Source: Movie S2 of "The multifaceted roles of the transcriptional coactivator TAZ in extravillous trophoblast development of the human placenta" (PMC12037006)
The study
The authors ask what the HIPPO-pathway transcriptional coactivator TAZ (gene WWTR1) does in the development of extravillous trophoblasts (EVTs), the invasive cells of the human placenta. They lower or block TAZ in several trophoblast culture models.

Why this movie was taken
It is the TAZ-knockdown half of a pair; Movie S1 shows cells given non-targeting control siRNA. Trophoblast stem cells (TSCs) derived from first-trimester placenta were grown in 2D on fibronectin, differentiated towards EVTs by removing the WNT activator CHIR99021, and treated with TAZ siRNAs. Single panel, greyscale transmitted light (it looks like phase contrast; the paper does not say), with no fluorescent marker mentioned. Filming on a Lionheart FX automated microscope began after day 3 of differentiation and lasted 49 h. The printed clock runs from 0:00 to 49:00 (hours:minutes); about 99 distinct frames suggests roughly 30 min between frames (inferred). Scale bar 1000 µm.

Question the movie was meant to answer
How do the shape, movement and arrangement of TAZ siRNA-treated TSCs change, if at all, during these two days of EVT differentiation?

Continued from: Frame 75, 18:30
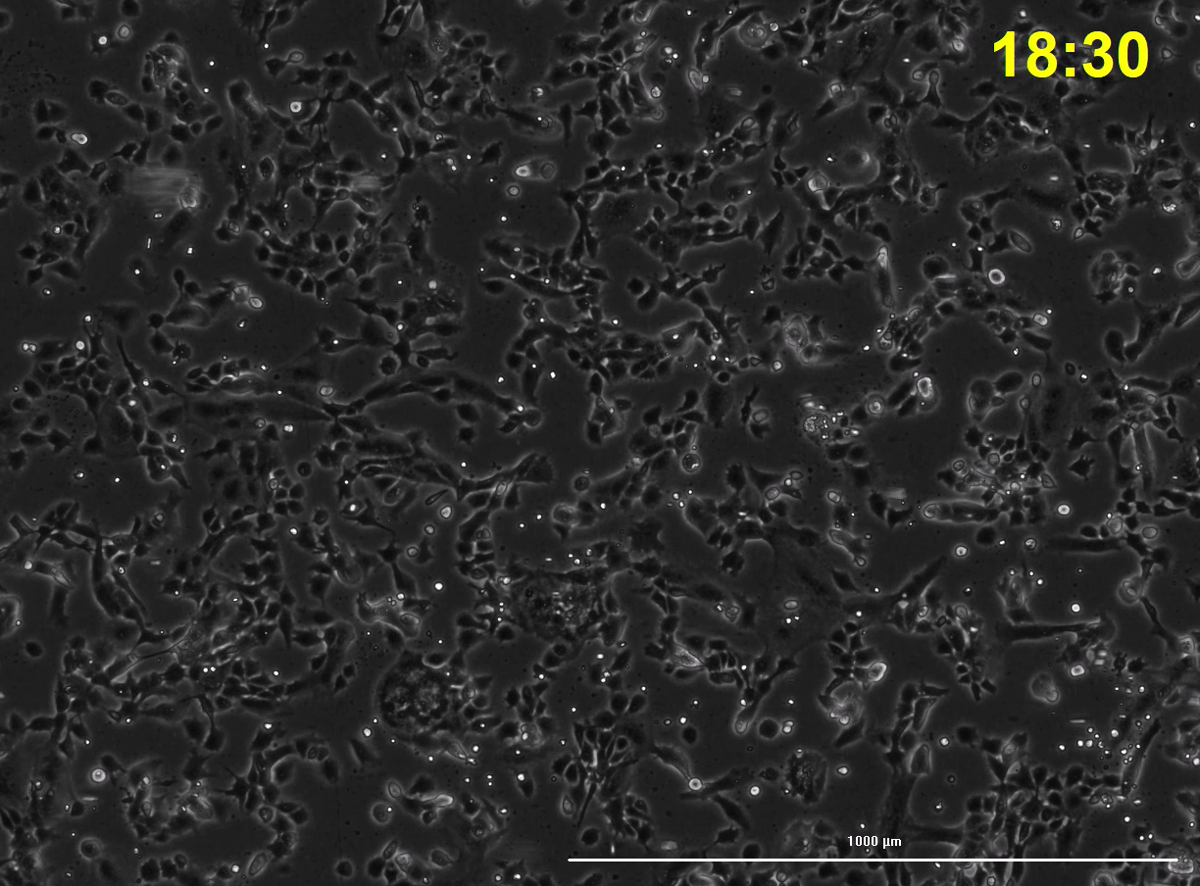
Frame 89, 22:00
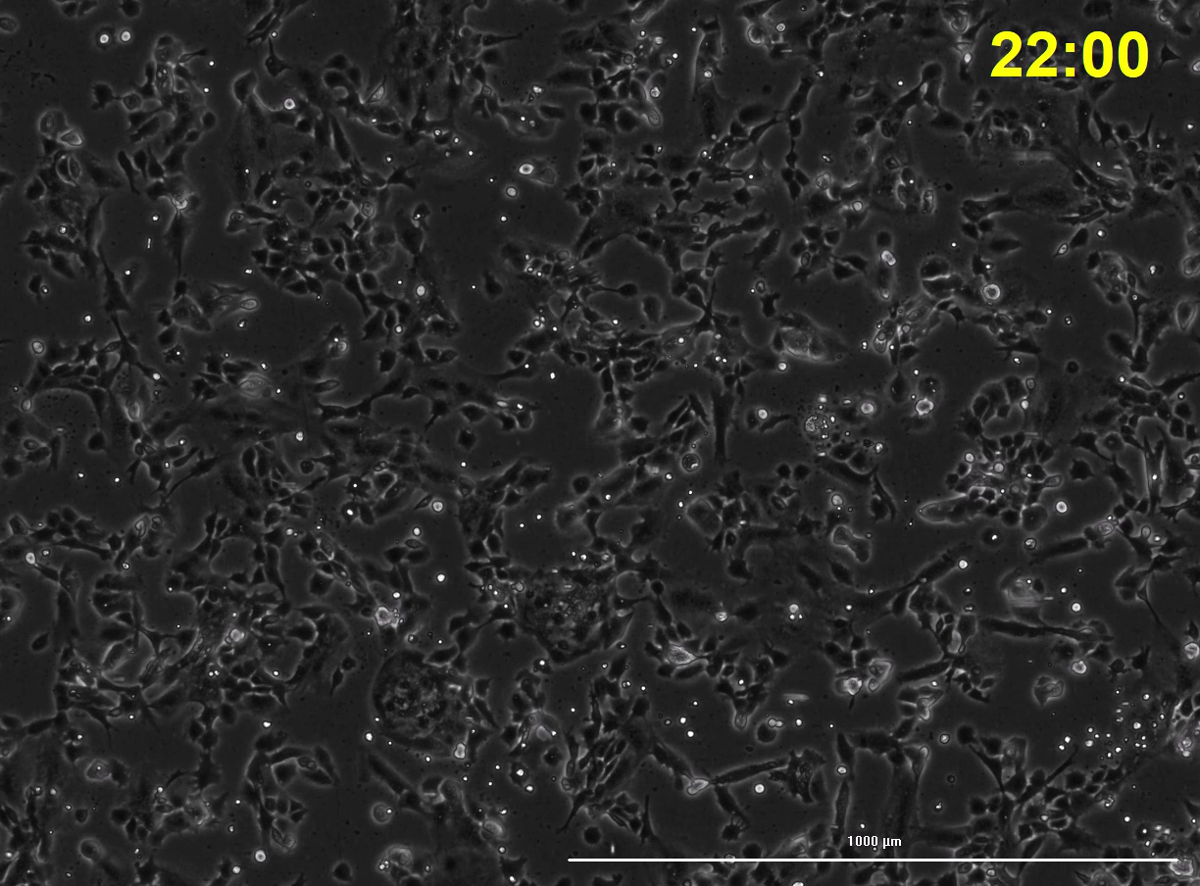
The trophoblasts keep swapping one set of links for another, but some cells hold a polarised shape for hours while others begin to flatten into thin sheets. The branching cord in the left half is still recognisable at 20:30, then splits by 21:30–22:00 into shorter groups. Beside it, low-contrast cytoplasm now fills the space between several dark, oval bodies, with no borders resolved between them. So loss of the cord is not only tension outlasting its junctions: some of its neighbourhood is spreading flat.

Below the right-hand island, the tapered cell keeps its long process throughout, and a thick, straight spindle to its right also stays stretched. In the centre, a cell has elongated by about 20:30 and remains narrow at 22:00. These cells probably have more stable adhesions at their ends, which is compatible with EVT-like polarity but not proof of EVT identity.

A smear moves steadily from upper left towards lower right between 18:30 and 20:30, strengthening the view that a clump detached and is drifting in the medium. The apoptotic vesicles remain uncleared. Bare matrix is near its widest, almost a quarter of the field, a little more than in control-siRNA cells at this time, so TAZ-depleted cells are not yet visibly slower to open gaps.

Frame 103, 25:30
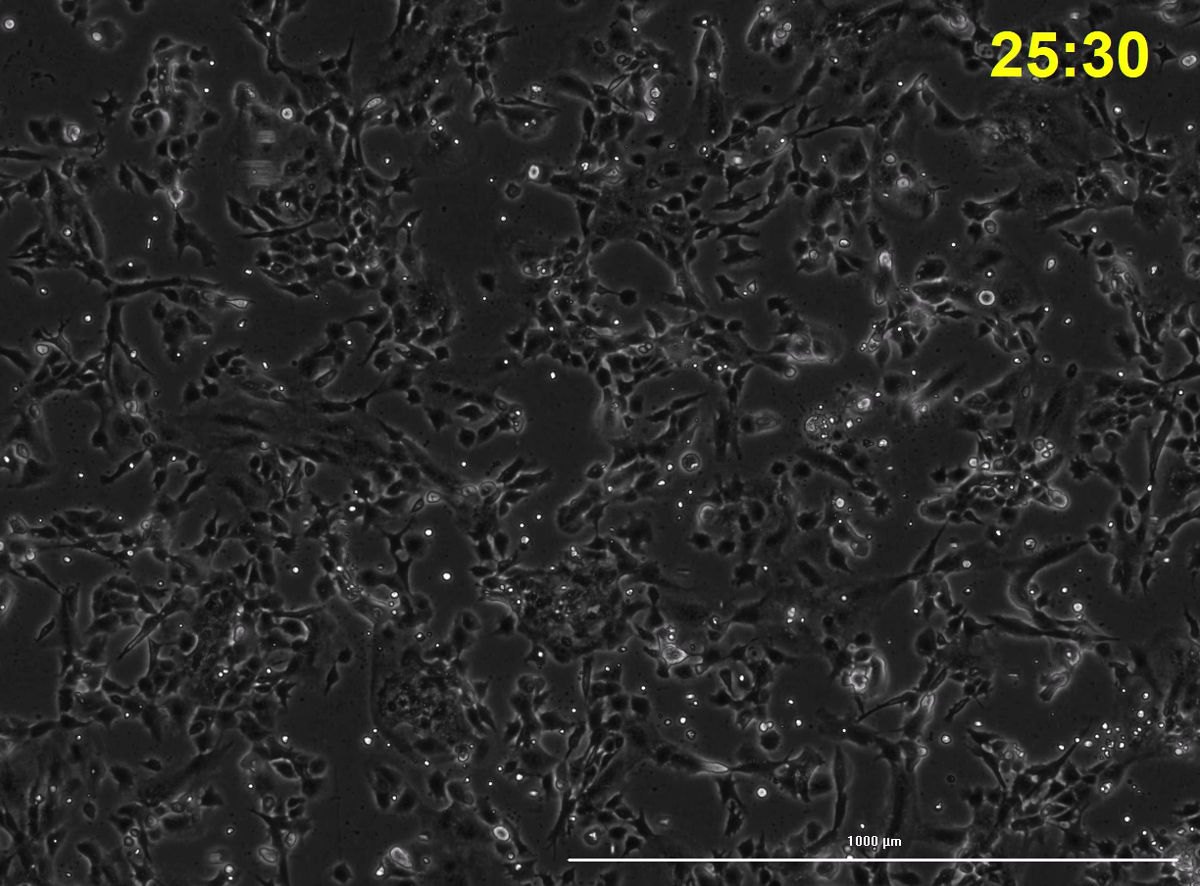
The trophoblasts are now taking two forms: some grow long and aligned, while others flatten into broad, thin sheets. In the left half, what looks like a bundle from about 23:00 is a continuous low-contrast sheet in which dark, elongated bodies lie parallel, with few borders between them. In the lower centre, a granular clump sends out a smooth, thin lamella by 25:30. The sheets could be a syncytium or very flat cells under shared tension.

Some rounded cells regain their grip on fibronectin. Near the apoptotic vesicles, a bright, rounded body lengthens by 23:00 and flattens into a radiating patch by 25:00–25:30, probably as new integrin adhesions let actin push the edges outward. Near the lower-right mass, the granular cell that had looked possibly dying stretches out, so it was alive.

Above the thick spindle, which stays stretched, another rounded body gives way to a curved, elongated shape by 25:00. Below them, the compact group opens into slender, diagonal cells, while long strands gather along the right side. Compact islands and open matrix remain.

Control-siRNA cells at this time are more uniformly spindle-shaped and show less of the smooth sheet, the first visible difference between the pair.

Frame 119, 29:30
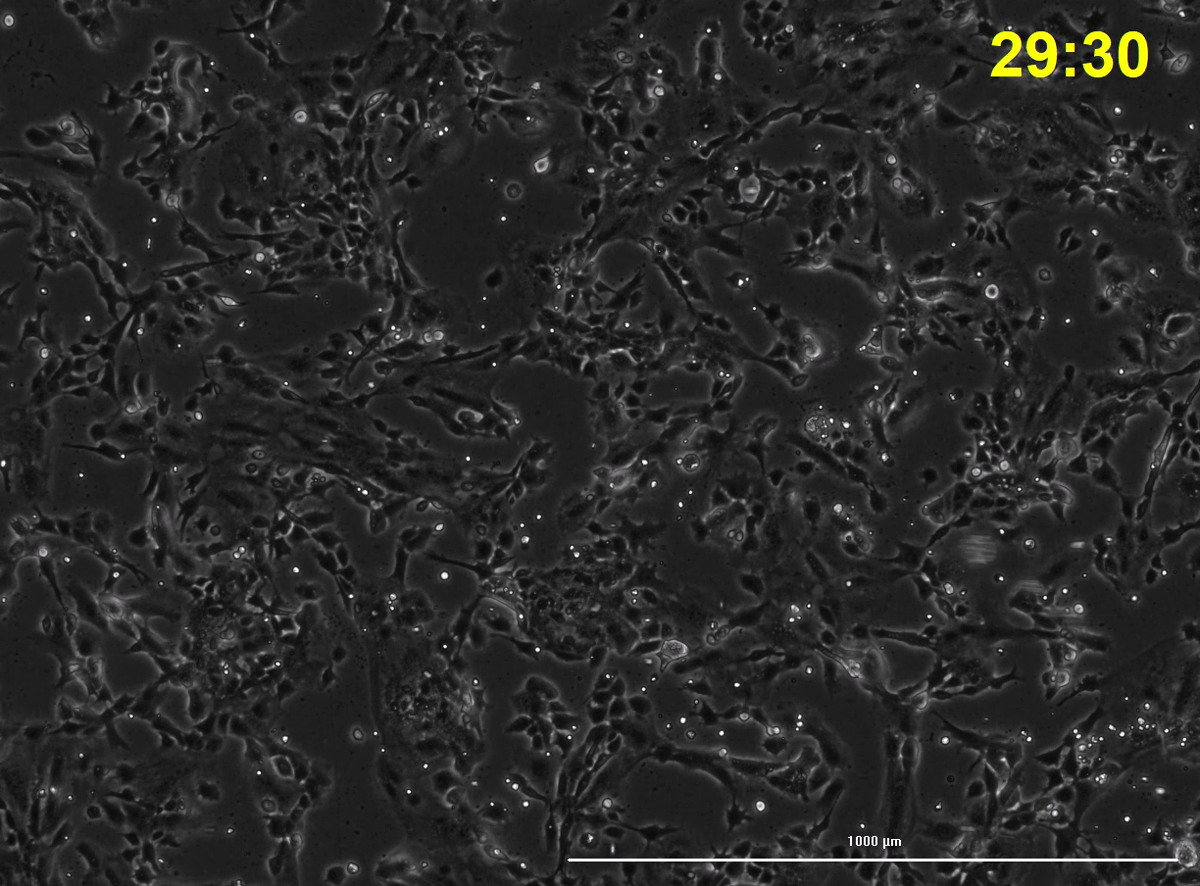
The trophoblasts extend multicellular strands across bare matrix while the flat sheets grow beneath and between them. In the left half, the sheet with parallel dark bodies now spans about 500 µm, and a narrow strand leaves its upper edge, crossing a formerly open gap to the central cells by about 28:00 and remaining at 29:30. At lower right, the old multilayered mass has spread into a thin sheet with one long, smooth edge. Adhesion to fibronectin is evidently winning over rounding and clumping in these places; smooth edges and many dark, oval bodies without borders suggest, but do not prove, multinucleate cytoplasm.

On the right, the thick spindle becomes part of a longer, nearly straight cord by 29:30. Cells probably reach out, join end to end and align under shared actomyosin tension. Elsewhere spreading is reversible: the radiating patch beside the uncleared vesicles narrows into slender bodies by 29:30, and the curved cell above the thick spindle shortens by 28:30. Below the spindle, a bright-rimmed cell flattens into a fan by 27:30.

A smear again crosses from upper left towards lower right, then slows after 28:00, consistent with a floating clump. Elongation survives TAZ siRNA, but control cells at this time are more often free-standing spindles and show less than half as much smooth sheet.

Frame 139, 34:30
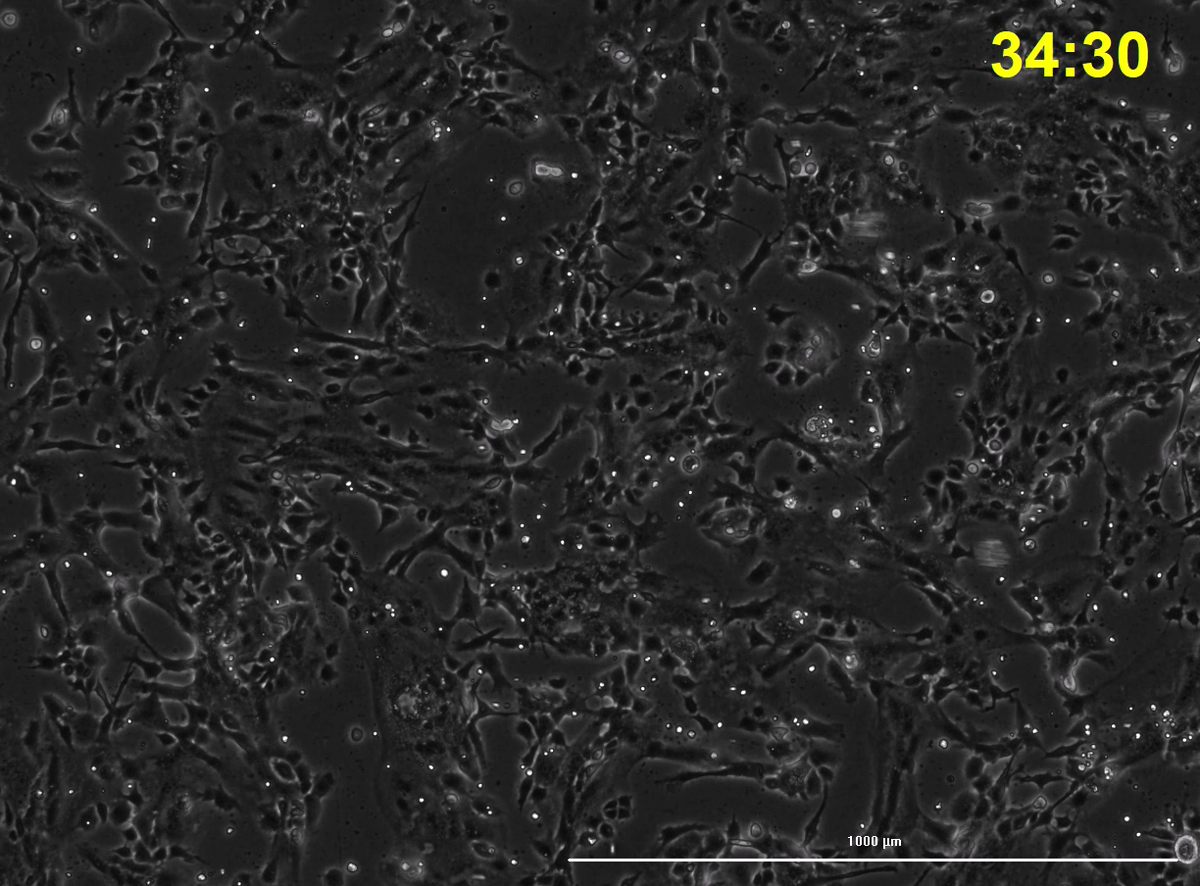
The trophoblasts are lengthening some links, at least one cell divides, and flat sheets now close over bare matrix. The narrow strand beyond the left-hand sheet becomes a long, nearly straight cord reaching the central cells by 33:30–34:30. On the right, cells gather into a column joining the upper group to the right-hand island. Probably, tension shared through junctions aligns connected cells.

At the spread patch above the uncleared vesicles, a tapered cell shortens and rounds by 30:30, shows a bar across its middle that fits a metaphase plate, and is replaced at 33:00 by two small cells side by side. TAZ siRNA-treated trophoblasts can therefore still complete mitosis. In the gap beside the right-hand cord, a bright-rimmed cell stretched between two strands at 31:00 lets go, is compact and round at 32:00–32:30, and lies against the far strand at 33:00: probably the same cell crossing the gap rather than detaching.

Bare matrix falls from about 23% of the field before this stage to about 20%, while the smooth, thin sheets reach nearly 10%, about three times the share in control-siRNA cells, whose gaps are still widening. Two separate smears at 34:30 show more than one loose clump; the lower-right one, staying put for five hours, is probably tethered.

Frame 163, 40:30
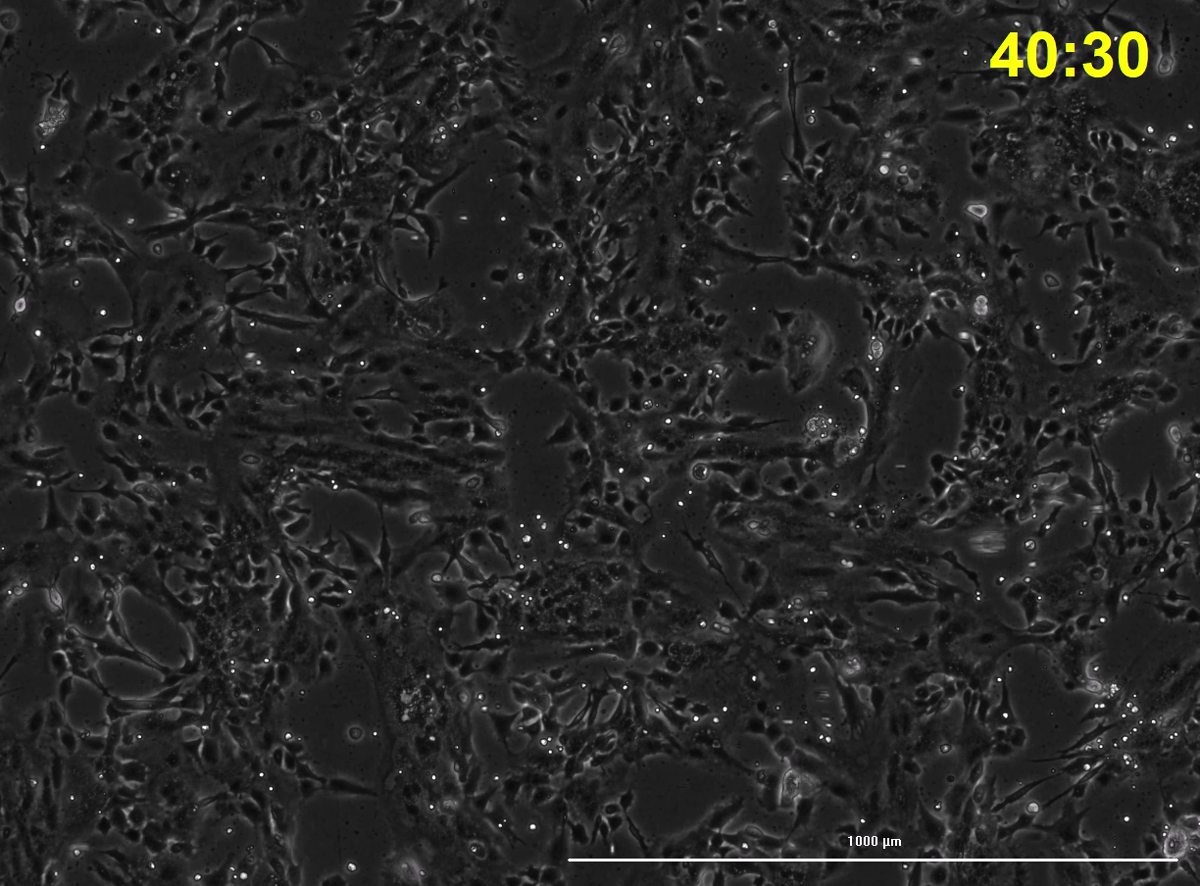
The trophoblasts are covering bare matrix mainly by flattening, even as some of their longest links break. Smooth, granular sheets widen in the left half, the lower centre and around the gaps, so bare matrix falls from about 20% to 17% of the field. Within several sheets, many dark, round bodies with nuclear appearance share cytoplasm with no visible borders, as in a syncytium, though flat overlapping cells remain possible.

The right-hand cord comes apart by about 36:30 into tapered cells, and several slender spindles persist there to 40:30. The long cord from the left-hand sheet to the central cells is also lost, and bare matrix opens at the sheet's end from about 38:30. Tension probably outlasted junctions or end adhesions. Such single, stretched cells resemble EVTs, but they remain local. Cells bordering the large upper-middle gap advance into it, and one near the top draws out a long, straight process by 38:30.

At upper left, a bright granule appears where several cells meet at 38:30 and breaks into granular fragments by 40:30, probably a dying cell. The older vesicles remain uncleared, and the lower-right smear stays put, supporting a tether.

Control-siRNA cells move the other way: by 40:30 they are mostly spindles and starbursts, and their gaps have grown to about 23%. Failure to open gaps therefore goes with TAZ siRNA, in one field of each.

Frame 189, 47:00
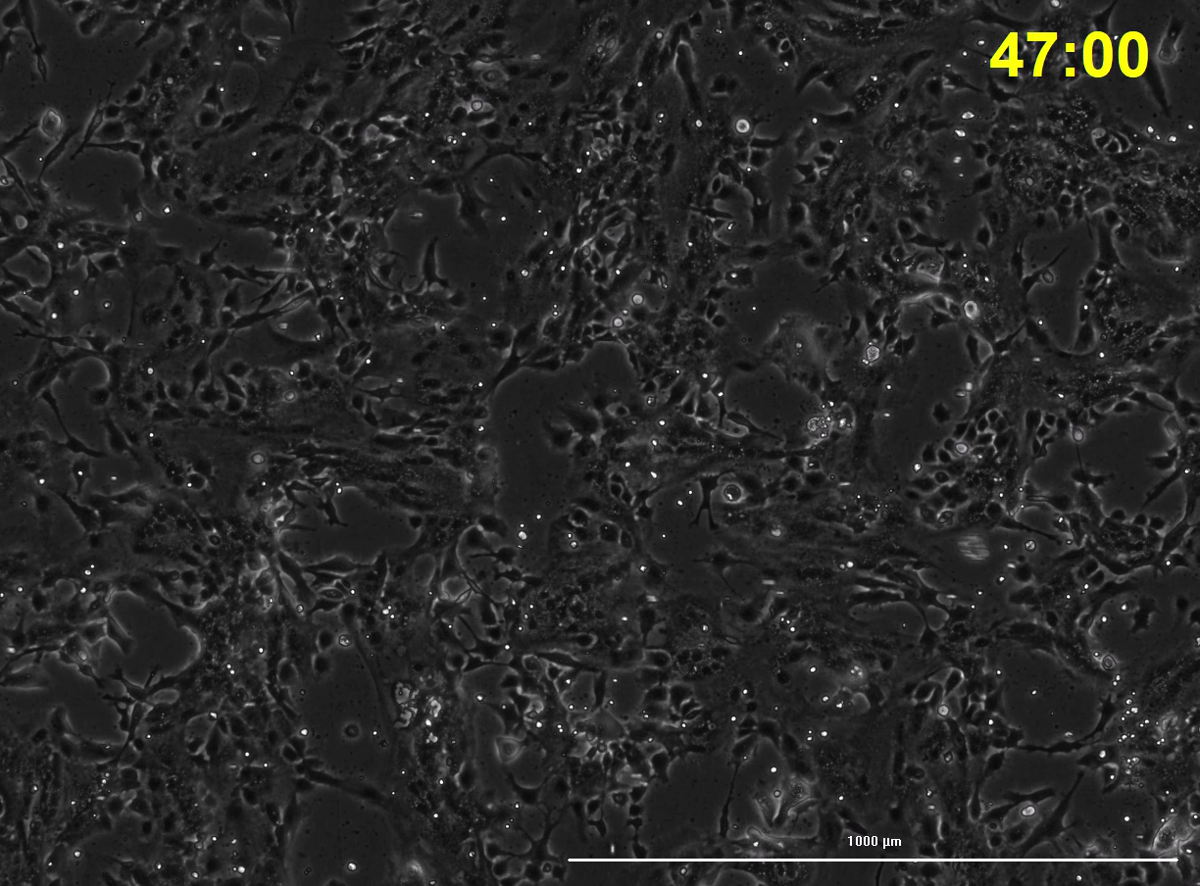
The trophoblasts are settling into flat sheets and tight islands, with elongation confined to the edges of the gaps. At the right-hand island, loosely grouped cells draw into a patch of polygonal cells by 43:30 and keep it to 47:00, probably because cadherin junctions again outcompete matrix adhesion. Most of the slender spindles beside it shorten or lose their alignment by 47:00. Between them, a rounded granular body with several dark inclusions forms beside a gap. In the lower right, tapered cells link by 46:00–47:00 into a strand closing off bare matrix.

The left-hand sheet stays flat and becomes more granular; only its end draws back a little. Over the whole field bare matrix is down to about 15%, whereas in control-siRNA cells it is well above a quarter and single spindles cross it. Weak retraction and weak dispersal, more than loss of elongation, therefore distinguish the TAZ siRNA-treated cells.

At upper left, the fragments left by the granular cell cling to its neighbours, ball up by 44:00 and are gone by 46:30, while a pale sphere beside them swells and disappears, consistent with completed death. The long process there at 43:30–44:30 belongs to a tapered neighbour that moves away. The lower-right smear sharpens at 46:00 into a granular body and then blurs, supporting a tethered clump. The older vesicles remain uncleared.

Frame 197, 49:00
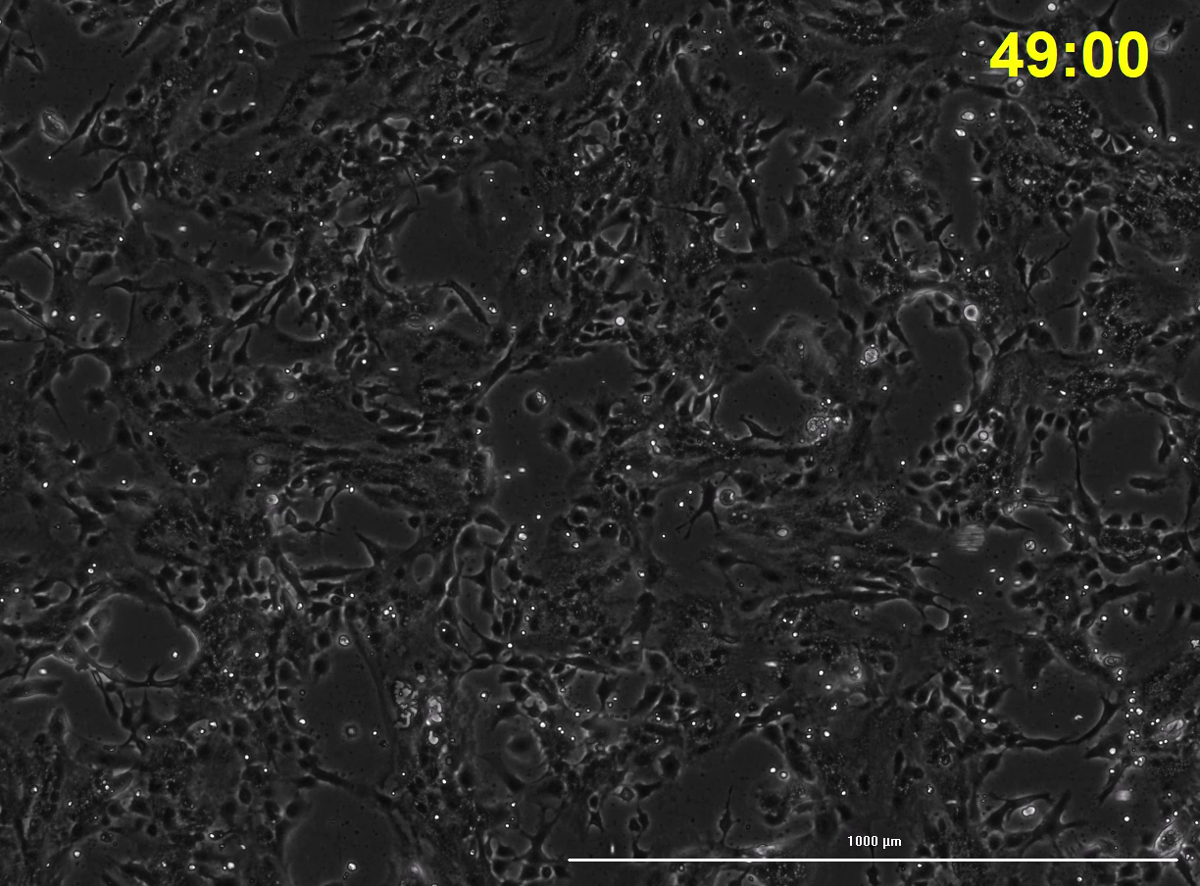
The trophoblasts end the movie as thin, granular sheets and compact islands around rounded gaps, with elongated cells mainly at the margins. The polygonal patch at the right-hand island is still tight at 49:00, around a granular centre, so these regained contacts last. Below and left of it, spindle cells link by 48:00 into a longer strand that lasts to the end, and near the centre a star-shaped cell keeps several processes. The upper-middle gap clears as cells inside it draw back to its edges.

In the lower left-centre, a cell is bright and round from 47:30 to 48:30, then looks flatter; this could be mitosis or respreading, but no daughters are resolved. Near the bottom edge, a thick granular body flattens into a thin, dark-speckled patch by 48:30, another clump going over to a sheet. The apoptotic vesicles remain.

Over 49 h, TAZ siRNA-treated cells could polarise, form strands and divide, but never became a largely spindle-shaped population. Control-siRNA cells did: at 49:00 they stand as single spindles, bipolar cells and tense starbursts in about 30% bare matrix, against about 14% here. In this pair, lowering TAZ goes with incomplete conversion and with flattening, rather than with failure of the cells to move at all.

